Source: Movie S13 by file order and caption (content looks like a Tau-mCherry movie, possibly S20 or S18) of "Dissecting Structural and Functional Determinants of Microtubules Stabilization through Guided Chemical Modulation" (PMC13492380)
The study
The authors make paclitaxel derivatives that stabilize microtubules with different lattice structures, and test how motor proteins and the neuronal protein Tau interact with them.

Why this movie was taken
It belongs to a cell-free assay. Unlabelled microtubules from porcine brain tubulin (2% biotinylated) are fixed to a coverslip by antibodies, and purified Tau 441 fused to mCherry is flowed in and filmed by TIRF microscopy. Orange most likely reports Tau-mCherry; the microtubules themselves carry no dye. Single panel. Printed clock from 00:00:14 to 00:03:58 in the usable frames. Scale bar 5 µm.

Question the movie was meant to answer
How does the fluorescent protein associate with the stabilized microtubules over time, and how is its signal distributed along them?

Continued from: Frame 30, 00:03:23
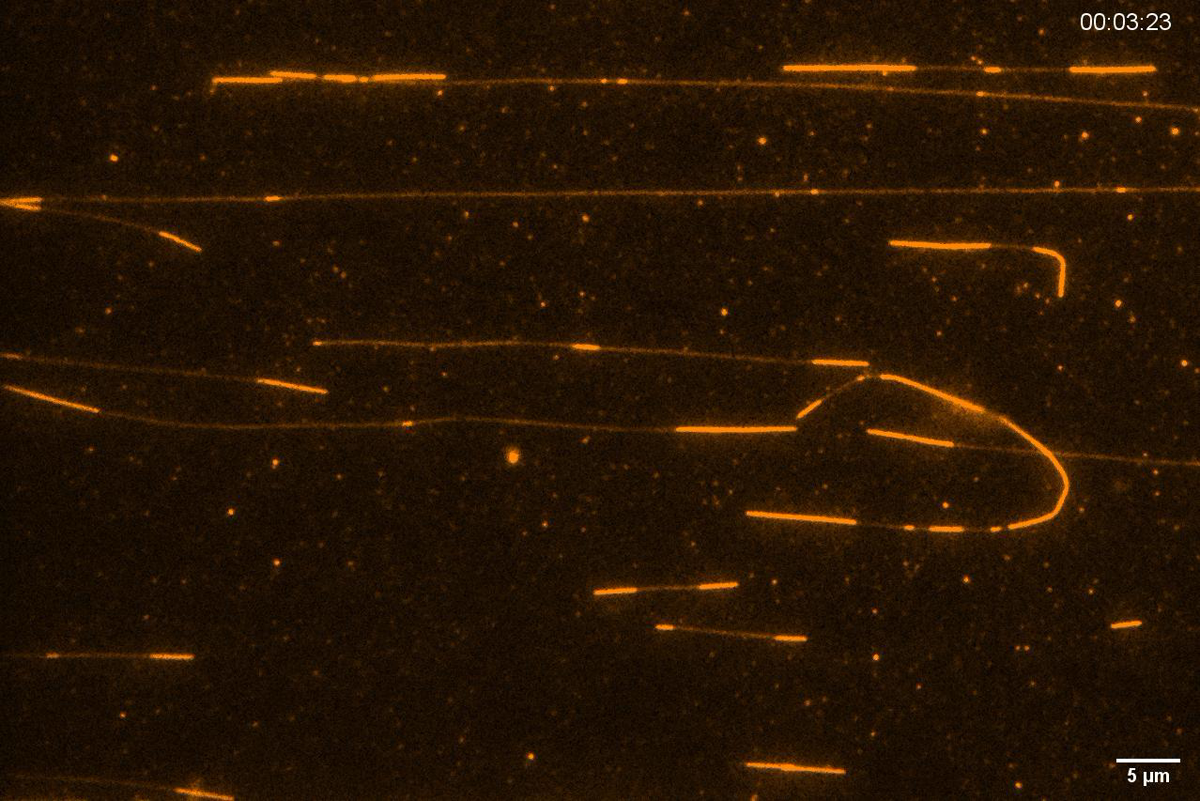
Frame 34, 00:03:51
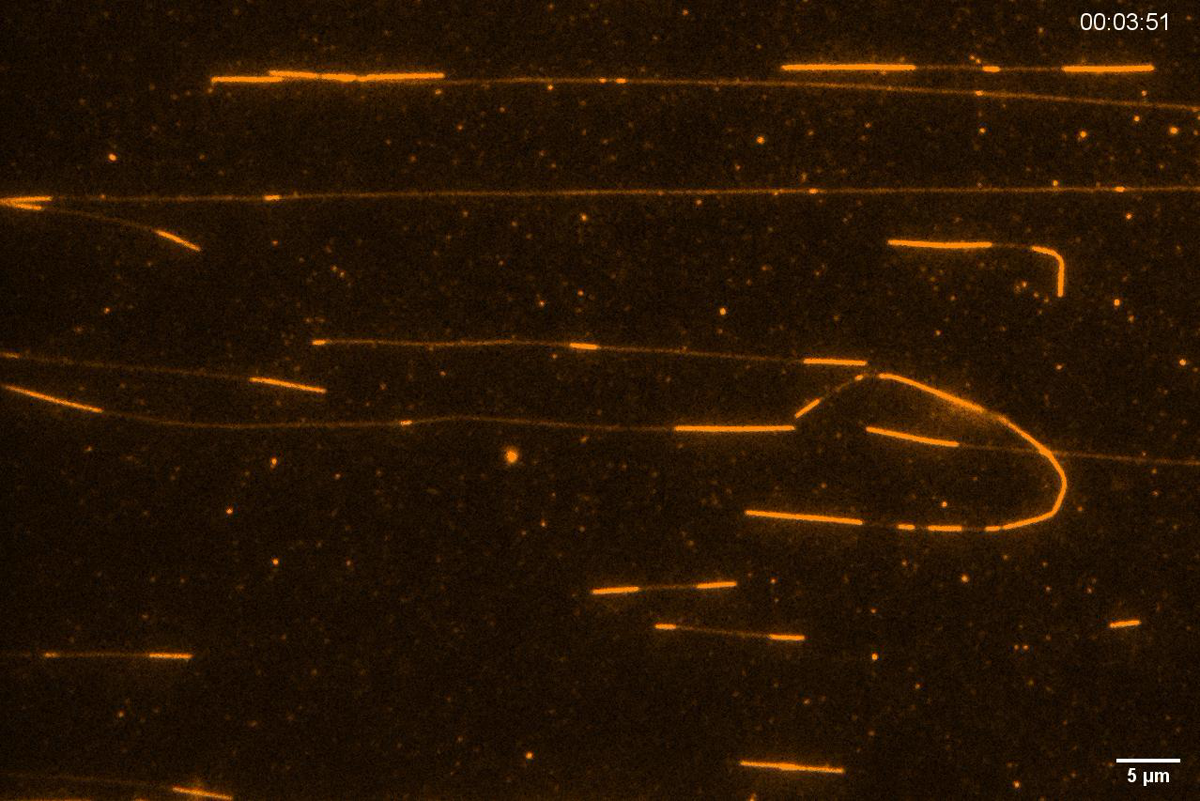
Tau's patches are still advancing, so growth has not run down. The loop's free-end patch, the end patch meeting the loop and the patch on the microtubule crossing it each gain about 0.5 µm in 28 s, near 20 nm/s, which fits Tau being retained at patch edges. Local stops persist within the same bath: on the uppermost short microtubule, one of the two facing patches barely advances although its partner gains about 0.5 µm, as expected if it has met resistant lattice. On the short filament lying along the long top microtubule's left part, the last gaps nearly close, so Tau now covers almost all of it.

Small patches can still start to spread: on the loop's lower arm, one dot becomes a dash. The patch that started there by 3:02 lengthens to about 1.3 µm and almost reaches the turn's patch. At the far end of the microtubule meeting the loop, the recent terminal patch also elongates, again favouring ends. Yet both broken ends' patches stay put.

The long straight microtubule is not wholly resistant, since a patch apparently on it, where another filament meets it, gains about 0.8 µm while its isolated dots remain static.

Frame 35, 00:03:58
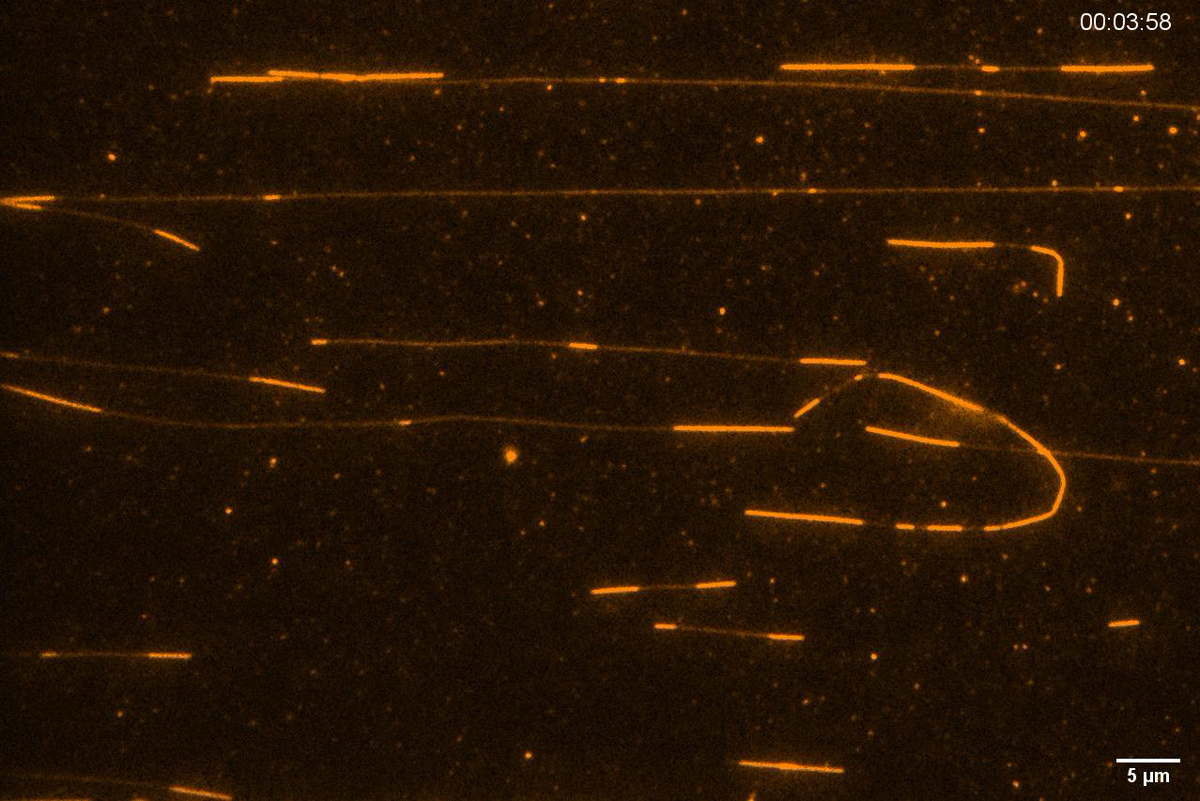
Tau's patches are still creeping outward as the recording ends, so the lattice has not reached a final Tau distribution. In 7 s, the end patch meeting the loop, the straight arm of the bent microtubule and the patch where a filament meets the long straight microtubule each gain only about 0.2-0.3 µm. That is close to the resolution limit, so no change in pace can be judged. On the loop's lower arm, the patch beside the turn still nearly touches the turn's patch, without a clear further change. The broken ends and isolated dots stay put.

Over the whole movie, Tau loads in two coexisting states: sparse binding along most of the lattice, which levels off within about the first minute, and dense, sharp-edged patches that start at discrete sites, mostly in the first half minute and often near ends, then lengthen and fuse without visibly retreating. By the end they cover roughly a third of the main microtubules' visible length. This is envelope-like, cooperative behaviour. Lattice compaction under the patches, and the stabilizer's role in limiting spread, remain inferences: this movie shows neither tubulin spacing nor a comparison drug.

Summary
Tau, a disordered microtubule-binding protein, coats fixed, stabilized microtubules in two coexisting states. It arrives between 0:07 and 0:14, forming faint threads with brighter puncta. Most patch sites appear by 0:28, and by 1:03 the patches are sharp-edged dashes separated by dim lattice. The sparse signal levels off within about a minute, while patches keep lengthening at their edges and fusing. The fastest edges move at roughly 40-60 nm/s, others pause or stay static, and the average pace per moving edge changes little; total coverage grows more slowly later mainly because fusion leaves fewer edges. Between 1:38 and 1:45 the looped microtubule apparently breaks at its kink, and both ends persist. By 3:58 the loop's turn is almost fully covered, but dense Tau occupies only about a third of the main microtubules' length and growth continues. This resembles the cooperative envelopes known from other work, which grow only at their boundaries (PMC13128492) and involve lattice compaction (PMC13619133). Compaction was not measured here.

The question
The movie answers clearly for these microtubules, but only partly for the study. The protein binds sparsely along the lattice, then accumulates from discrete sites into dense patches that spread and merge without visible retreat (0:14, 1:03, 1:59, 3:23). At 3:58 its distribution is still discontinuous and differs greatly between microtubules. Fixed, growing patches fit Tau far better than walking kinesin, though images 7 s apart cannot follow individual motors. Companion Tau recordings help with dose more than with drug. One shows the same arrival and spreading patches, and another refilms those microtubules while the solution signal rises again: a sparse stretch of about 6 µm then fills within 14 s. Slowly converting lattice there was therefore not refractory, and Tau supply probably matters. Their labels conflict, so the stabilizer's role cannot be compared. In other work Tau forms envelopes on taxol lattices but not on GMPCPP ones (PMC13619133), which fits a taxane here without proving it. Single-molecule exchange, tubulin spacing and the final steady state are not resolved.

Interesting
1. The long straight microtubule has relatively strong sparse binding but few spreading patches (1:03-3:58), and the bare parts of the long top microtubule and of the one meeting the loop behave alike. Sparse affinity and patch formation may therefore depend on different lattice properties, although bundling or uneven illumination could contribute. I am moderately sure. Label-free imaging could count filaments, and cryo-EM could compare lattice spacing and protofilament number across drugs.

2. Patches start densely around the loop's turn and often near ends (1:03), and curved lattice becomes almost fully covered (3:23). Strain or terminal lattice may favour initiation, but defects could too, and at least one long end patch began about 3 µm inside. I am moderately sure of the pattern and unsure of the cause. Controlled bending by flow, and laser-cut new ends, would separate these.

3. The loop breaks while patches spread (1:38-1:45), and the slope's patch lengthens faster around that time. Compaction between anchors might add tension to a bent, weak site; photodamage, or two abutting filaments separating, is equally plausible. One event gives low confidence. Break frequency could be compared with and without Tau at matched illumination, using dimly labelled tubulin to track length.

